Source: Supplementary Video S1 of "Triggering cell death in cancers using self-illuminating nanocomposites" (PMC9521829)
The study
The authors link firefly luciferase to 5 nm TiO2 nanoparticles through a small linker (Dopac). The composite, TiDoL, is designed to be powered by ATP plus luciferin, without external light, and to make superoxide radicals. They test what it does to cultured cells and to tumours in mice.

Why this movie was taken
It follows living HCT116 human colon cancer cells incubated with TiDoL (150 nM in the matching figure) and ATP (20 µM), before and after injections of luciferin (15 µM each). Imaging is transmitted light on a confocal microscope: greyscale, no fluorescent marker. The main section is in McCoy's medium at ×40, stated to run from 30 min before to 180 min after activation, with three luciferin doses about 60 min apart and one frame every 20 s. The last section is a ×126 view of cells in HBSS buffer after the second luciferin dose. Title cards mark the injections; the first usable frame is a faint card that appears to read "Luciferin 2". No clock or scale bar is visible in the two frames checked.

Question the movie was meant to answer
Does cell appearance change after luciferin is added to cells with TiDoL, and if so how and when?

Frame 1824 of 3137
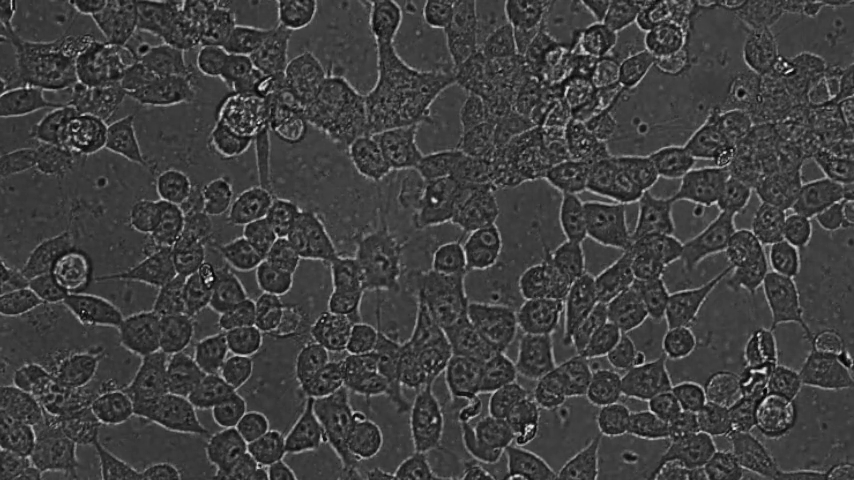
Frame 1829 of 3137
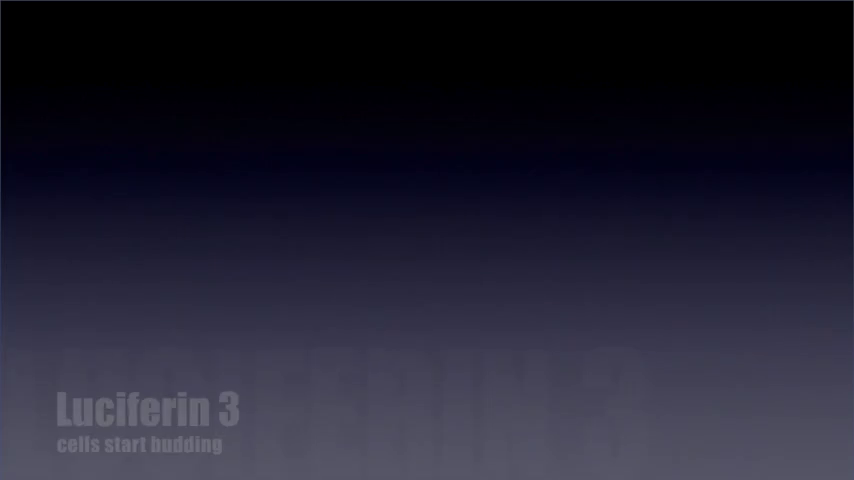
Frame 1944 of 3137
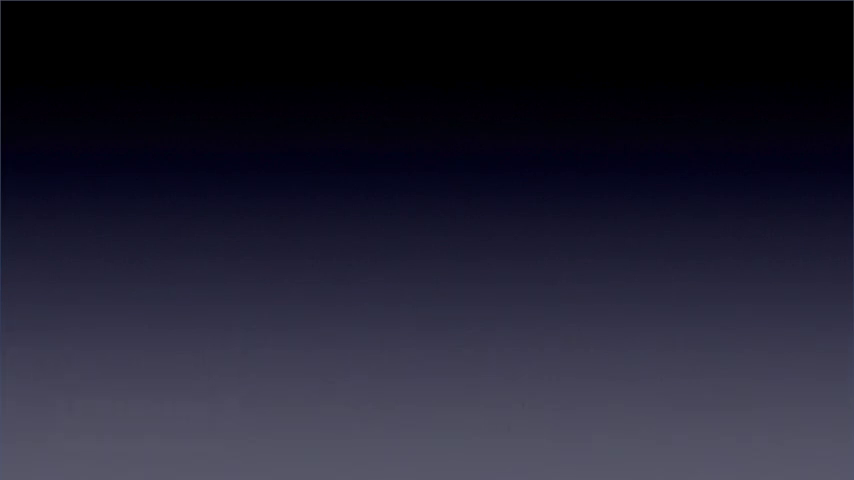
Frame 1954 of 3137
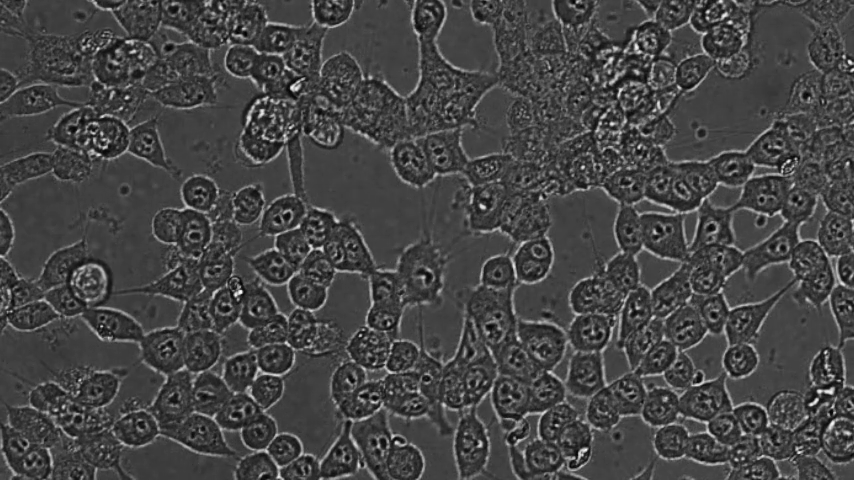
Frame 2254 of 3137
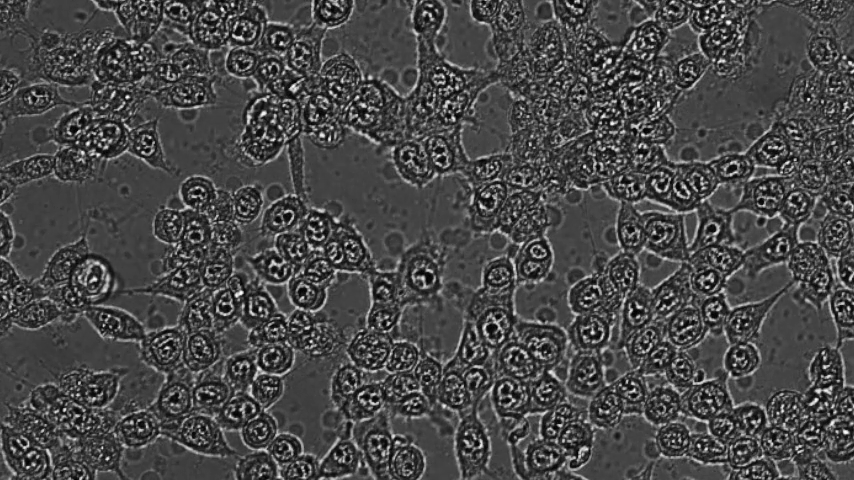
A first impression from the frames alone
Nuclei coarsen across the culture before membranes bleb. Seen: nuclei are faint at 1824, distinctly darker and clumped when cells return at 1954, stronger at 1970, and only by 2039 are many pale spheres evident. The change affects almost every nucleus and spares a refractile fragment, so focus alone is a weak explanation. Known: ATP loss and changes in ions or polyamines compact chromatin in other cells. Inference: the nucleus may be reporting energy or ion failure before the plasma membrane visibly gives way, and may be the earliest label-free readout of the lethal step.

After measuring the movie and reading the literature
Nuclei turn coarse before dying cells bubble
After the third luciferin dose, all 33 nuclei measured became clumpier, and in 10 of 10 cells where a bubble could be timed the nucleus was half changed first; the paper already reports the nuclear change but calls the two events concurrent.

First, what is missing. No movie has a DNA dye, propidium iodide, a focus series, or untreated or luciferin-only HCT116 cells. The order of events rests on one field of one movie, and I did not repeat it at other thresholds.

The nuclear change is real. After the third luciferin dose I followed 33 hand-picked nuclei. Their texture had been flat through the ATP section, was already raised when cells returned after the title card, and went from 25.1 at frame 1957 to 37.3 at 1981. In that uninterrupted stretch cell rims and two refractile fragments stayed flat, so focus or contrast alone is a poor explanation. Later, rims and fragments rise too, and across the title card scale and brightness change, so neither part carries the claim.

Bubbles tend to follow. Fourteen of the 33 cells had an open edge to score and ten gave a detected bubble; the nuclear half-rise came first in ten of ten. The three-quarter point came first in seven and tied in three. The lead is modest: measured alike from frame 1957, the two population curves reach 10% together and half at 1975 and 1987. Bubbles above cells would be missed.

Repetition is partial. In Video2 HCT116 nuclei coarsen after luciferin, although they had drifted upward before it, and the YAMC field shows no rise. The order is not resolved there; Fig. 4D shows bubbles within 0.3-1 min. In the x126 section bubbles appear one or two sampled frames after coarsening starts, but rims rise as much as nuclei, so it is weak support.

The paper already reports darkening nuclear membranes and condensing chromatin after the third dose, and calls bubble formation concomitant. Its Fig. 2A has no frame between 155 and 162 minutes. Only the measured order is added.

The proposed meaning is untested. ATP loss compacts HeLa chromatin within ten minutes, but nothing here reports ATP or ions. The paper's endpoints show propidium iodide in nuclei, and oxidative photodamage elsewhere admits it within three minutes, so the membrane may leak before it bubbles. Nuclear condensation in photo-oxidative necrosis is known. I conclude that the event is genuine, ordinary in kind and already reported, with a small and provisional detail of order. Propidium iodide and a DNA dye, timed in the same cells, would decide whether that detail matters.

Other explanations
1. Early membrane permeabilisation makes nuclei more visible and condenses chromatin, with blebs a later sign (about 45%, compatible with the main explanation). For: PI-red nuclei and red stain through cell and nucleus in Fig. 3; PI entry within 3 min of photodamage in PMC2939899. Against: no timed PI here; in PMC2939899 nuclei kept their shape.
2. ATP loss with cation or polyamine driven compaction (about 25% as main driver). For: compaction within 10 min of ATP depletion in HeLa. Against: no readout; ATP was supplied.
3. Apoptosis, the authors' reading (about 15%). For: annexin, Hoechst. Against: synchrony, PI-red nuclei, no nuclear fragmentation seen.
4. Focus, gain or sharpening alone (about 5-10%). For: the 3079-3091 jump changes nuclear SD 39.9 to 35.5 and rim 32.9 to 24.5; rims rise with nuclei in the x126 section; drift before luciferin in Video2. Against: flat rim and fragments in 1957-1981; the focus sweep at 997-1015 does not visibly give this pattern.
5. The order is a detection bias (about 35%): blebs above cells or out of plane are missed, and the nuclear and bleb criteria are unequal. For: equal 10% points. Against: clear examples by eye of coarse nuclei with no bubble at 1963-1969.

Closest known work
Nearest: PMC9521829 (source, opened by passages): same cells and event, reported as concurrent and unmeasured. Left as new: only a measured order, nuclear half-rise before detected bleb in 10 of 10 cells of one field.
PMC4284736 (opened by passages): ZnPc photodynamic treatment of HeLa gives pyknotic or granular chromatin in necrosis with PI-positive nuclei; stained time points, no order against blebs in the passages read.
PMC2939899 (opened by passages): photosensitiser necrosis, PI entry within 3 min live; nuclei kept their shape.
PMC3694102 (opened by passages): ATP depletion compacts HeLa chromatin within 10 min, reversibly; no blebbing in the passages read.
PMC10329692 (opened by passages): condensation and blebbing in ethanol-stressed neurons, reversible, over hours.
PMC2362416 (not opened, search text only): necrosis with perinucleolar condensation at high photosensitiser dose.
PMC4635527 (not opened, search text only): reversible compaction in ischaemia.

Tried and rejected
Focus or gain as the sole cause: rejected for frames 1957-1981 by flat rims and fragments, but not excluded for the x126 section, where rims rise with nuclei. Change across the title card: set aside (scale and brightness change). Bleb-area fraction in Video2 and the x126 section: unusable for onset (0.19 by frame 426 before luciferin in Video2; a jump at the fade in the other), so order there was judged by eye. YAMC as a clean control: limited, because it is another cell line and Fig. 4A shows weaker conjugate signal in it. Minutes: not derived, since no clock is visible and every sixth frame was decoded. Not run: bleb onset at several thresholds with matched nuclear onset; the call allowance was nearly spent.

